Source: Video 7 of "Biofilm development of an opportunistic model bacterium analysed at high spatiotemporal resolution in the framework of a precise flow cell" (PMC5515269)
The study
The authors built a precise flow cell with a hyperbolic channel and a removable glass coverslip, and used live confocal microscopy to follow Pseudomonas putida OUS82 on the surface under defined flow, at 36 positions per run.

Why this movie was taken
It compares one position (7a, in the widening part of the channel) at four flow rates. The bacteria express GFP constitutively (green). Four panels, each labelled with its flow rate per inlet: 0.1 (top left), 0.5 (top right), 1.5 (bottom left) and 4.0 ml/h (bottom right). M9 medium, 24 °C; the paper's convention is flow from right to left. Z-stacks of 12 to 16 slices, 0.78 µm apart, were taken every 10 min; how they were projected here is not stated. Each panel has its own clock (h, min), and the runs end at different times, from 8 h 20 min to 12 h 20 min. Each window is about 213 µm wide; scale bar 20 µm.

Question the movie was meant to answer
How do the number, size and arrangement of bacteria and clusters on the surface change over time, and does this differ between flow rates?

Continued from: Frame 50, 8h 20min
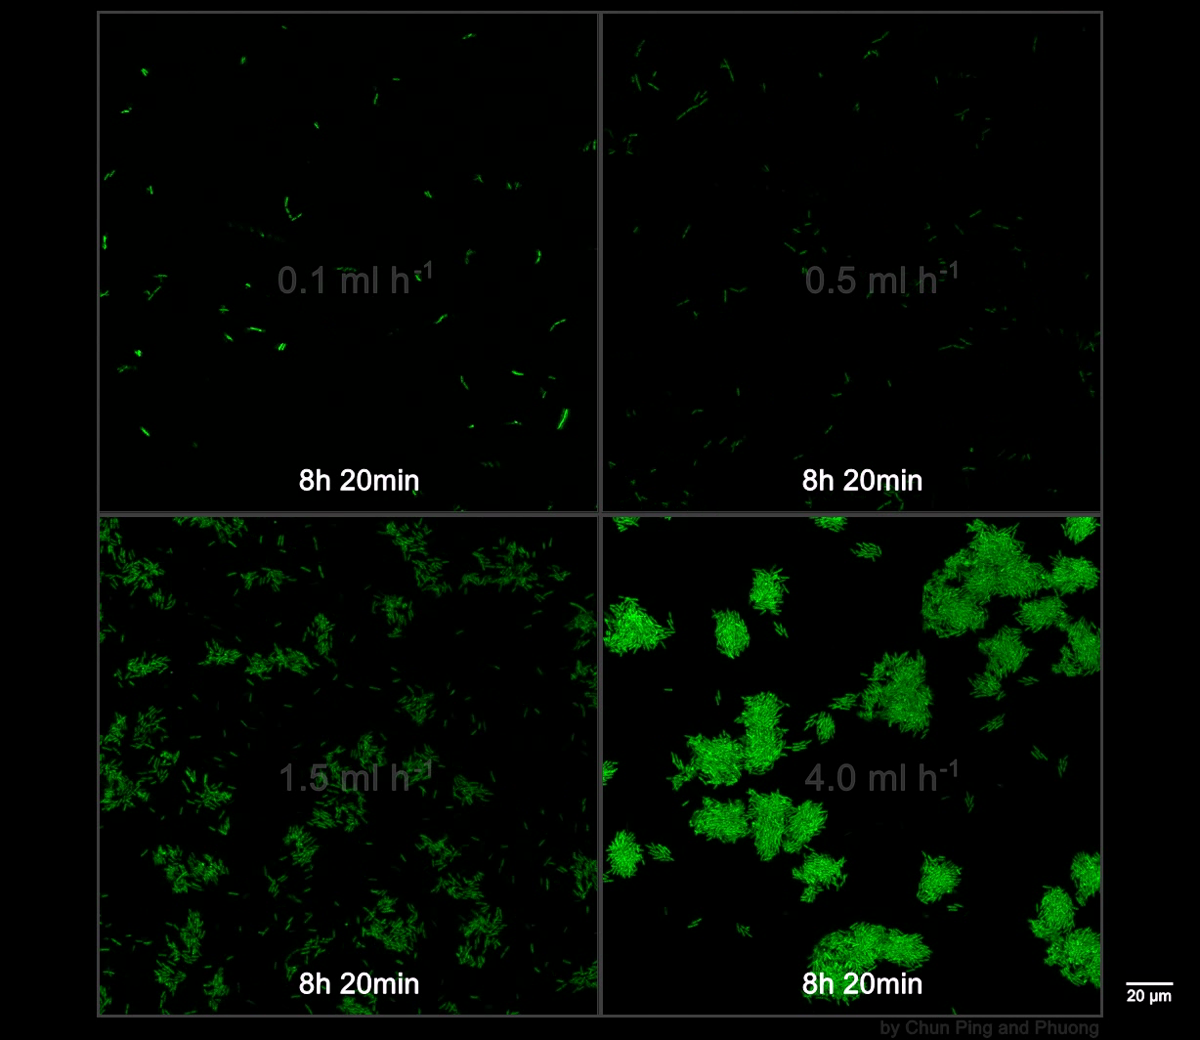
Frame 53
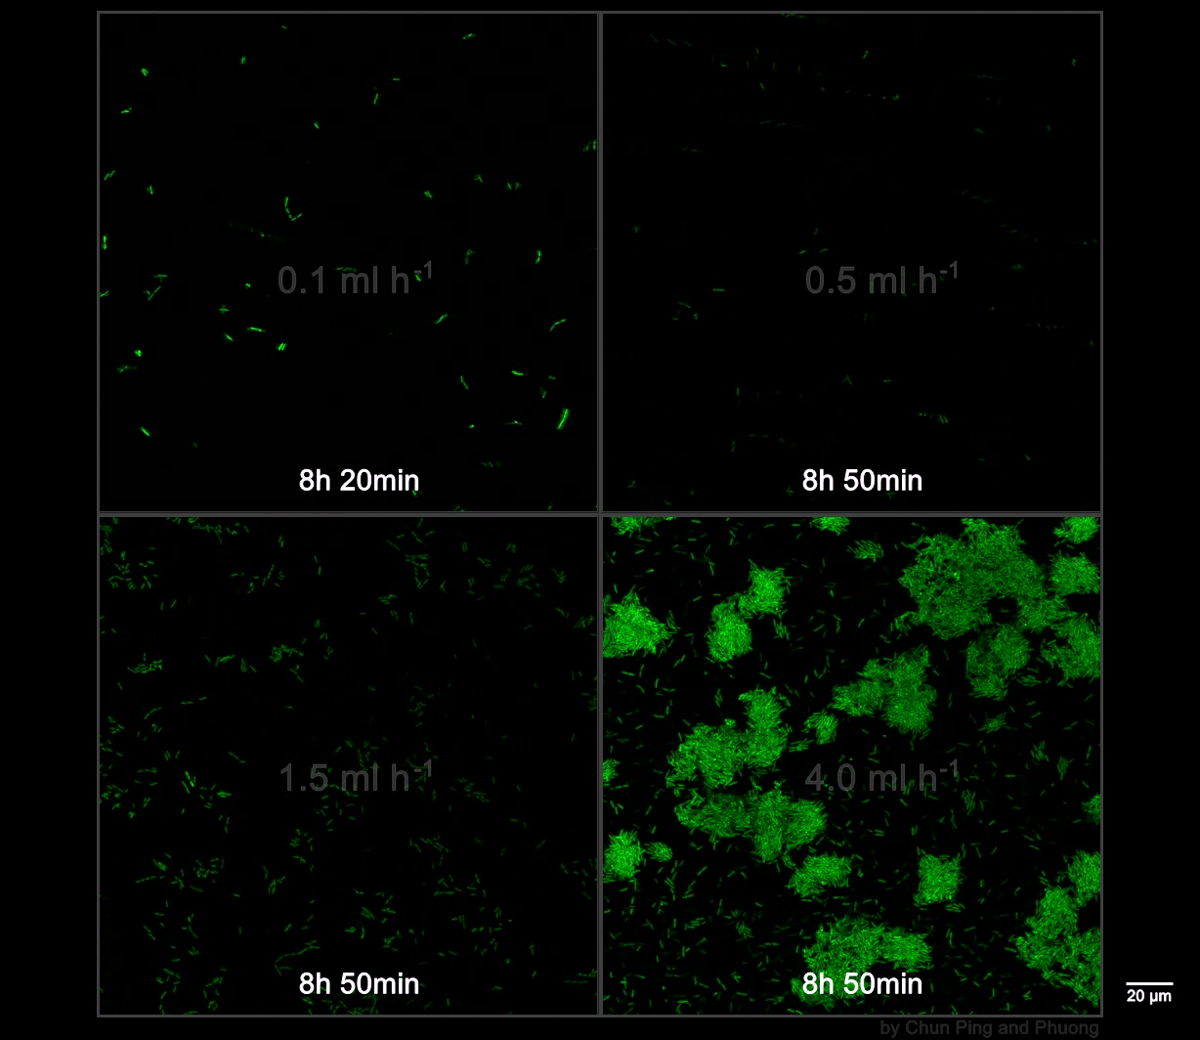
At 4.0 ml/h, *P. putida* now settles en masse on glass that had stayed nearly bare. Singles begin appearing by 8h 30, number many dozens by 8h 40 and probably several hundred by 8h 50. That is far too fast for division, so these cells were probably released elsewhere, and even this flow does not stop them attaching. Similar influxes preceded dispersal at 0.1 and 0.5 ml/h, so release here may be near. Small clones stay compact, but the larger clusters keep spreading, mainly downstream, and neighbours fuse. Some develop a looser texture at 8h 50, so growth and early loosening probably overlap.

At 1.5 ml/h clones empty to scattered rods on their old footprints. At 0.5 ml/h very few attached cells remain, and by 8h 50 faint rows of evenly spaced dashes run roughly along the flow. Each is probably one cell drifting near the glass, caught in successive slices, which fits failed adhesion. The 0.1 ml/h run ended at 8h 20.

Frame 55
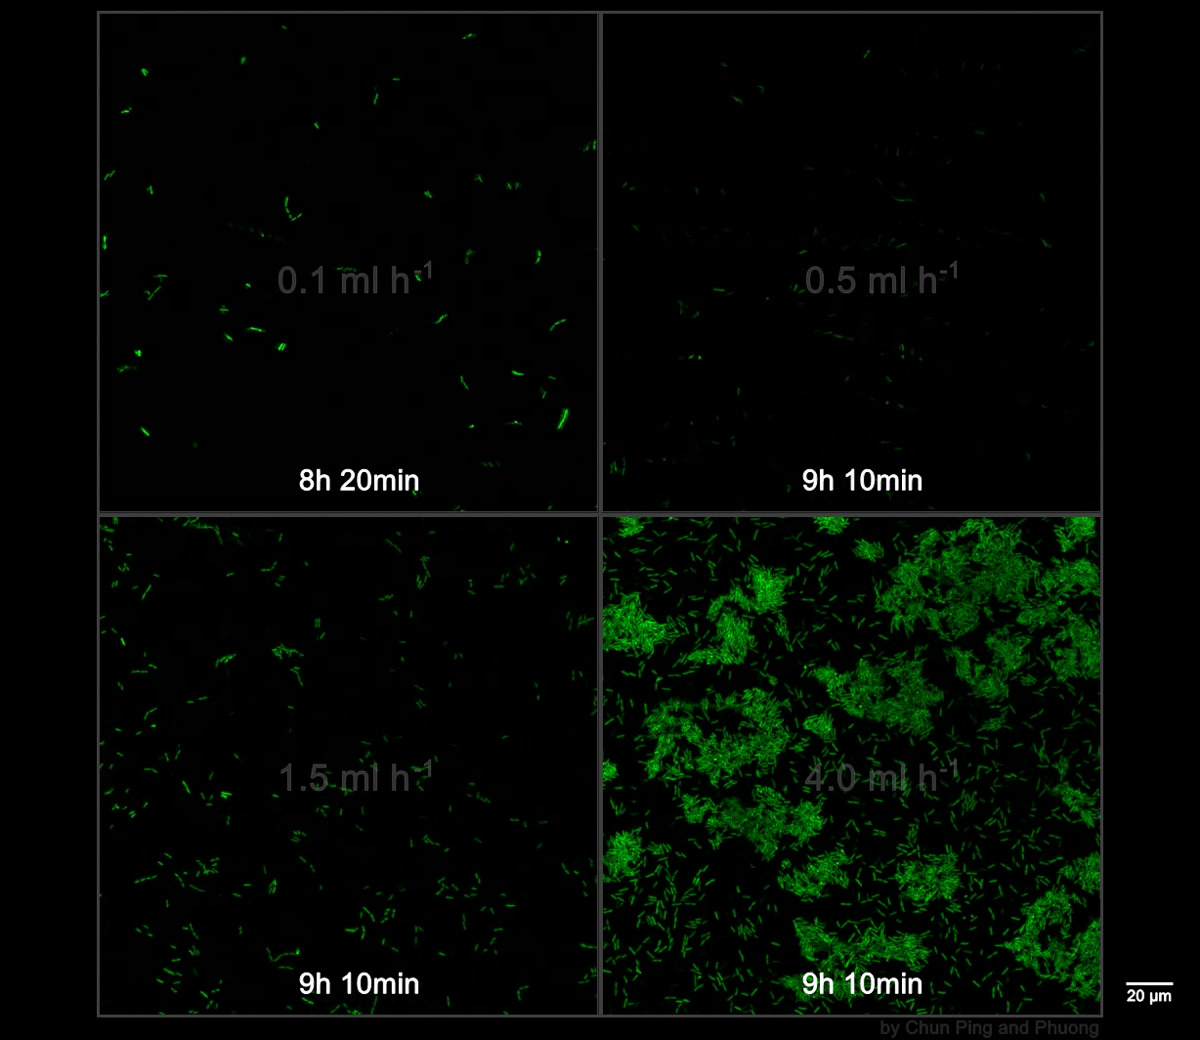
At 4.0 ml/h, *P. putida* clusters are now dispersing, the last flow rate to do so and about 2 h 20 min after general release at 0.1 ml/h. The largest clusters go first: by 9h gaps open in the merged clusters at the upper right and left of centre, and by 9h 10 the latter is partly hollow, its downstream part reduced to a curved rim. Medium-sized clones loosen mainly in the last 10 min, while some of the smallest stay compact. Larger clusters probably starve themselves of carbon or oxygen sooner, which would trigger LapA release inside them.

Singles keep accumulating on bare glass, now perhaps partly from these clusters, so many cells still attach while others let go. The influx again came before local dispersal, and the 40-fold faster flow has delayed release without preventing it.

At 1.5 ml/h the remnants thin further and old footprints fade. At 0.5 ml/h the glass stays nearly empty, with faint drift tracks still passing.

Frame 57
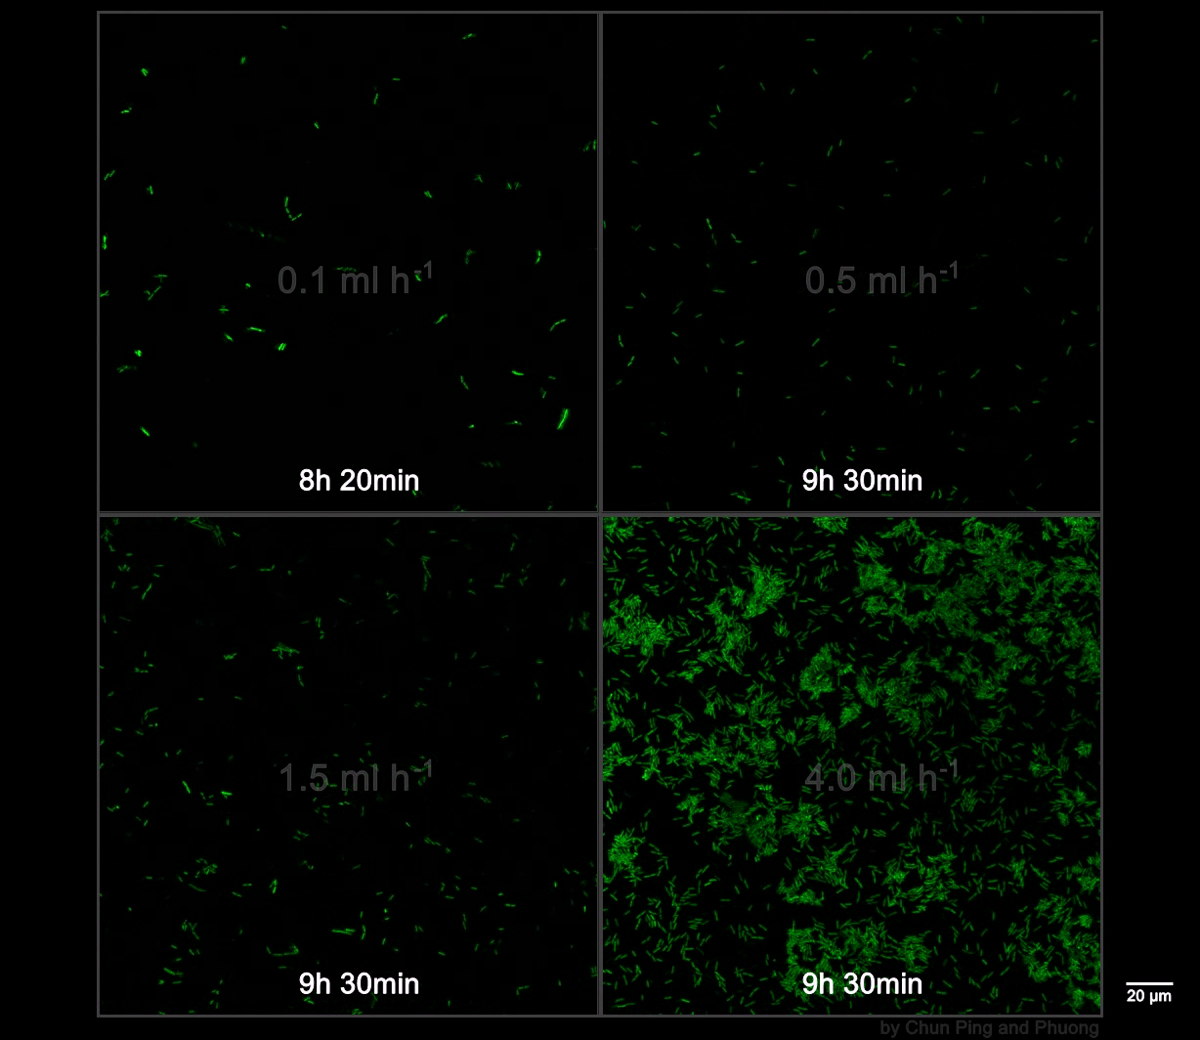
At 4.0 ml/h, *P. putida* dispersal is now general, and even clones that had held together are breaking up. By 9h 20 the merged clusters have wider gaps, and by 9h 30 the hollowed one left of centre is scattered patches and the small clone beside it has opened and largely dissolved. Size therefore delayed release rather than preventing it. The glass between clusters stays crowded with singles, so many cells still hold on while clones fall apart, unlike the sparse remnants at slower flows. Some singles may be clone-mates that let go and resettled nearby.

At 0.5 ml/h, about 300 rods appear on nearly empty glass by 9h 20, too fast for growth, and by 9h 30 only about a quarter of them are still in place. The flow-aligned drift tracks seen at 9h 10 are missing at 9h 20, when a few dashed tracks near the upstream edge instead run steeply across the usual flow. Flow may therefore have paused, letting free cells settle briefly. Cells can still touch down, but lasting adhesion has failed.

At 1.5 ml/h, remnants thin slightly, without regrowth.

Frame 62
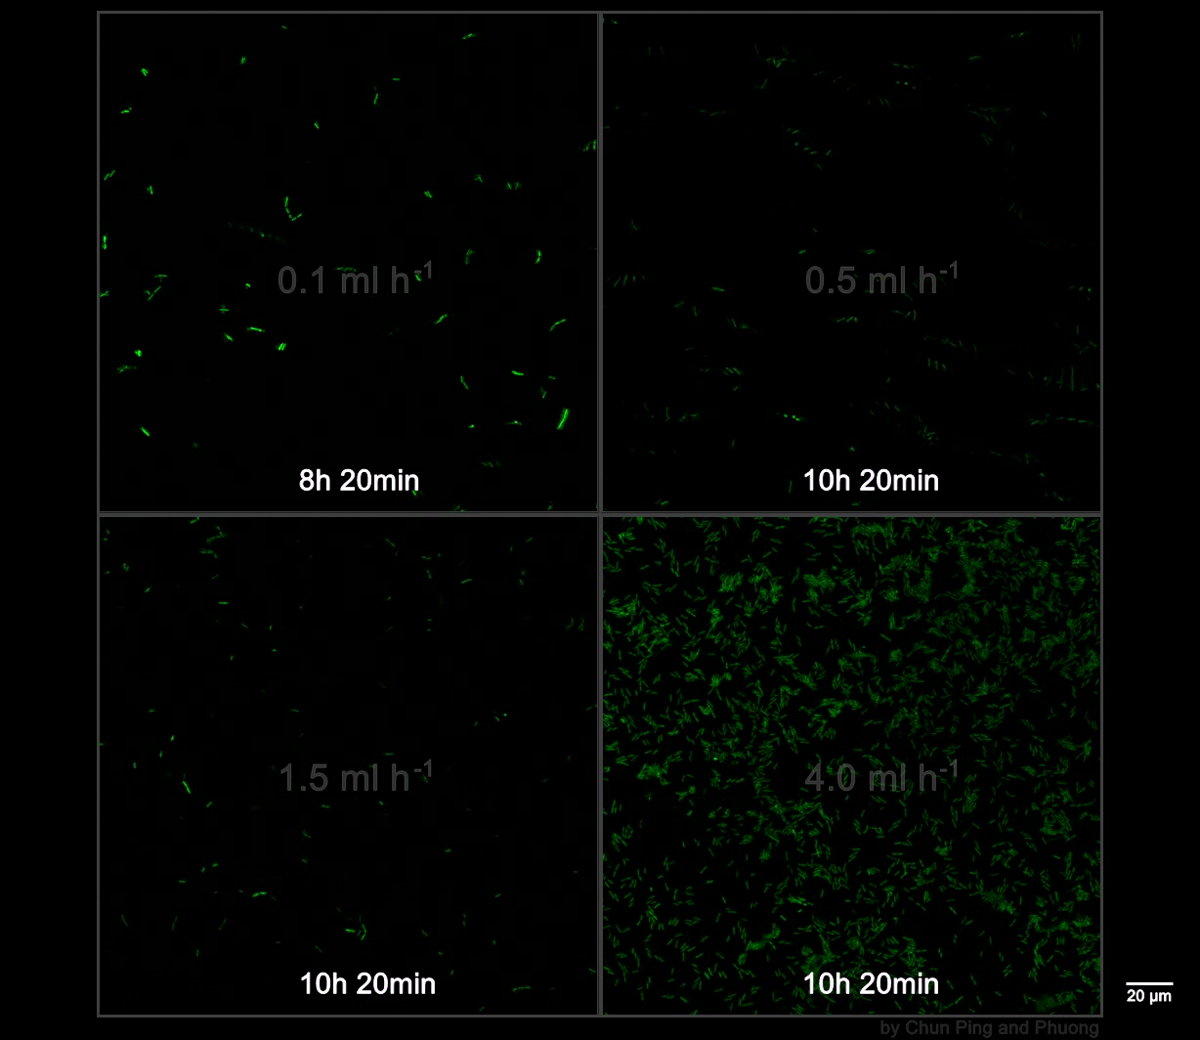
At 4.0 ml/h, *P. putida* dispersal has turned a clustered biofilm into a fairly even carpet of single rods and small groups. Clusters thin steadily over 50 min, and by 10h 20 most old footprints are hard to pick out. Cells between them remain plentiful, so clusters lose cells faster than the singles do. Some clone-mates probably resettled nearby, but falling cover means many left. Dimming exaggerates the loss, yet cannot dissolve clusters. Release is slower than at 0.1 or 0.5 ml/h, perhaps because fresh supply and continued settling partly offset it.

At 0.5 ml/h, drift tracks return at 9h 40, rods appear en masse again at 9h 50 with the tracks gone, and by 10h 10 to 10h 20 the crowd has given way to tracks once more. Hardly any rod present at 9h 50 holds its place at 10h. Because crowds and tracks alternate, a fluctuating flow that lets free cells pause on the glass now looks likelier than waves of new attachment, though neither is measured here.

At 1.5 ml/h, remnants fall to a few dozen, still without regrowth.

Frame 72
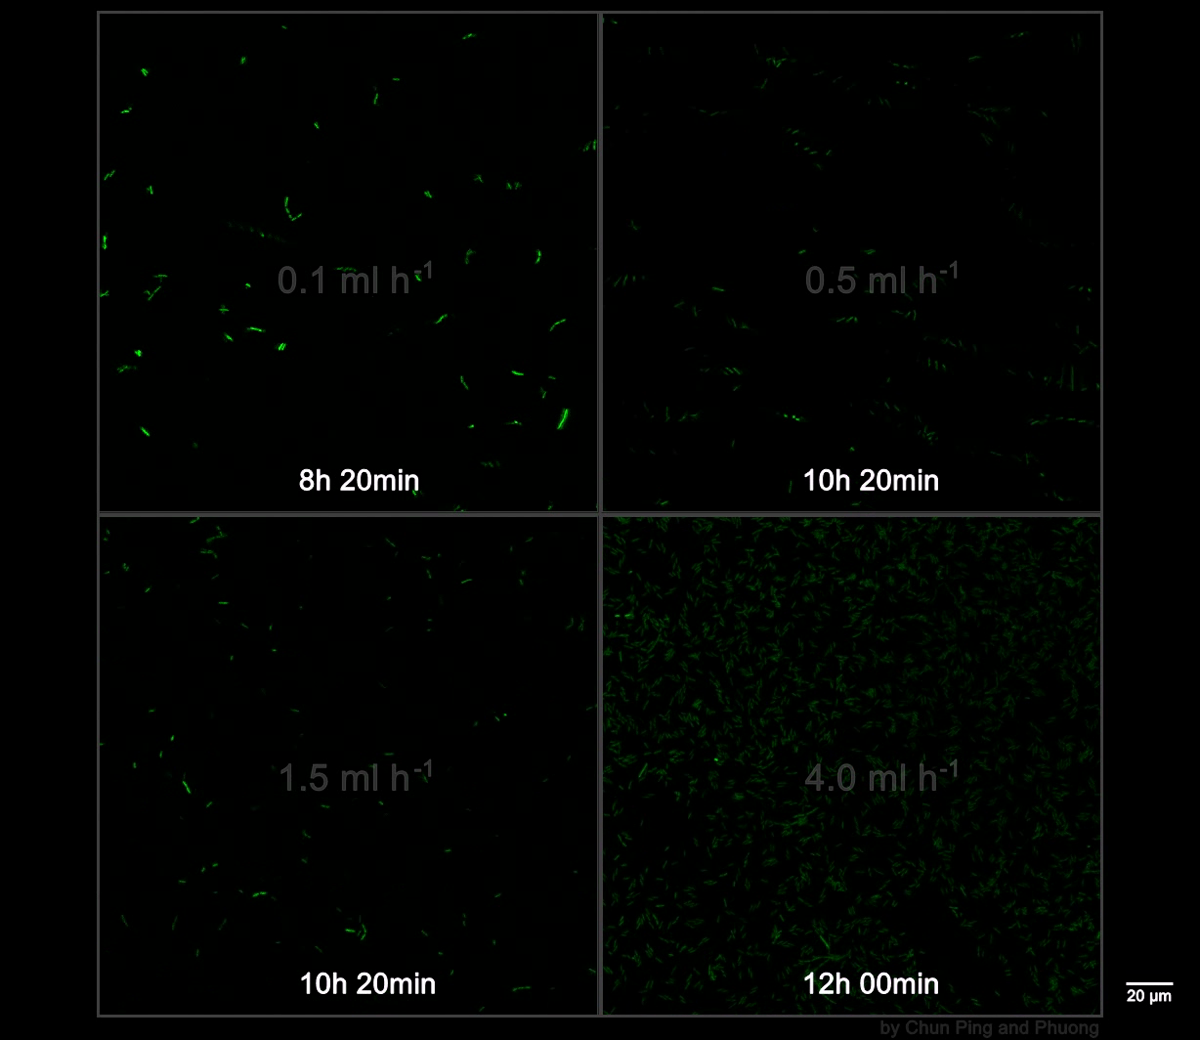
At 4.0 ml/h, *P. putida* has lost nearly all its clustered organisation. Over 100 min the last dense patches, still visible across the upper half at 10h 20, thin out within about 50 min and become a nearly even layer of separate rods. The layer itself lasts: roughly a thousand rods or small groups remain at 12h, whereas slower flows left only scattered cells, so letting go of clone-mates need not mean leaving the glass. About three quarters of the rods hold their place from one image to the next, and many positions stay occupied through the whole interval, so most cells are firmly held and exchange is slow. Dispersed cells probably each receive more fresh medium than packed ones.

No new microcolonies form, although clones earlier doubled in about an hour. Either these cells have nearly stopped growing or their daughters no longer stay together. A few long, thin bodies persist, possibly filaments or chains.

The steady dimming could reflect bleaching, focus or less GFP per cell, and may hide some losses. The other three runs have ended, so their panels show no later behaviour.

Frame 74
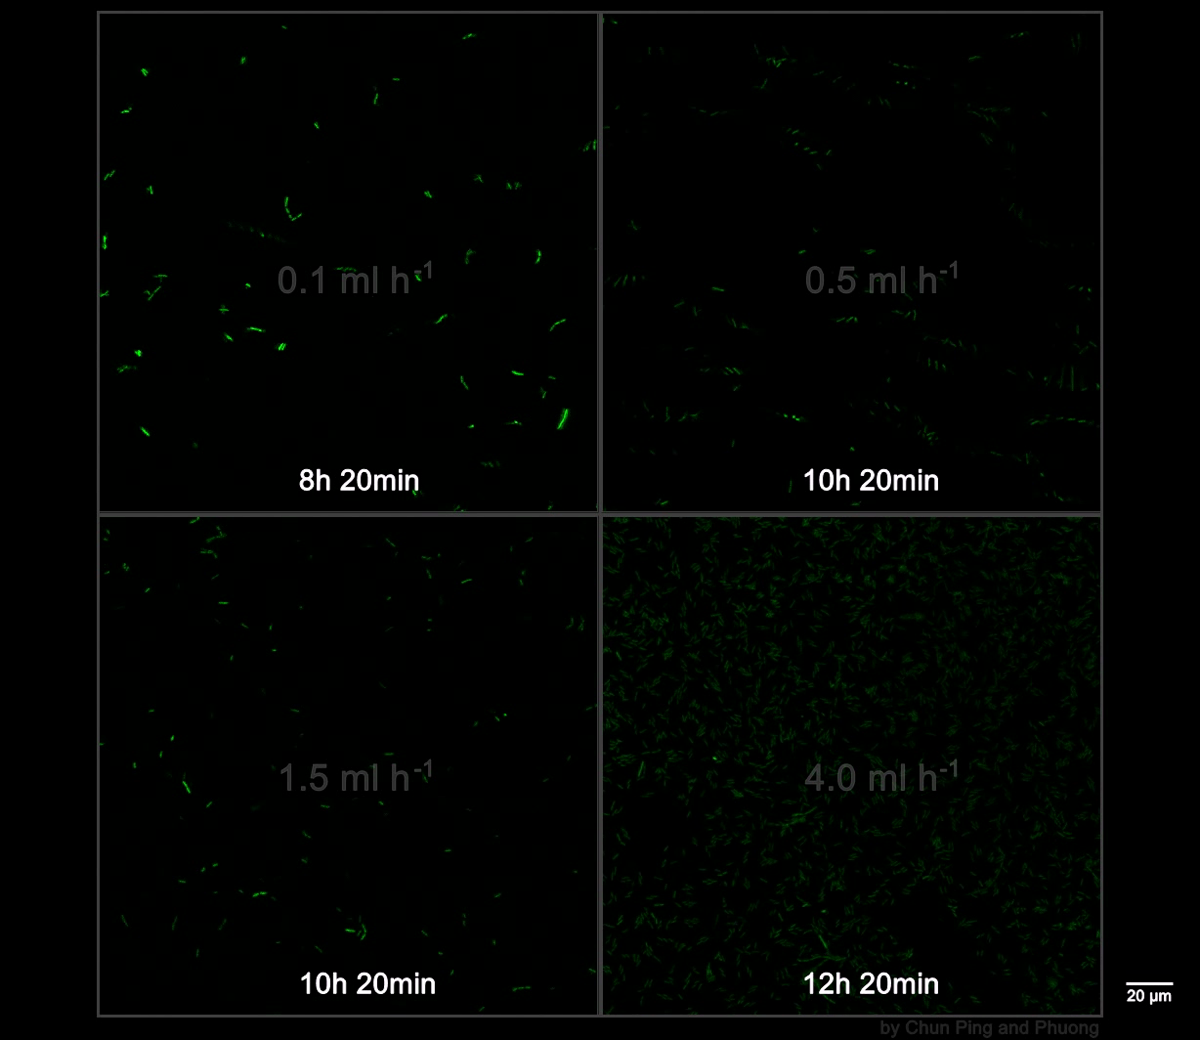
At 4.0 ml/h, *P. putida* persists as a thin layer of mostly separate rods, with little visible change over the last 20 min. Long bodies and a bright cell hold their places, and about 70% of all rods are found where they were 20 min earlier, so most cells are firmly attached. A bright pair at the left edge is gone by 12h 10, showing that local exchange or loss continues. The sparse patch at the lower right does not fill in, which gives no sign of the mass settling seen near 8h 50.

No clones reform. With flow still running, that probably means growth is slow or daughters leave, though 20 min is only about a third of the earlier doubling time. The layer dims almost everywhere while most rods remain discernible, so bleaching, focus or less GFP per cell explains this better than mass detachment, although faint losses could be missed. The other runs have ended.

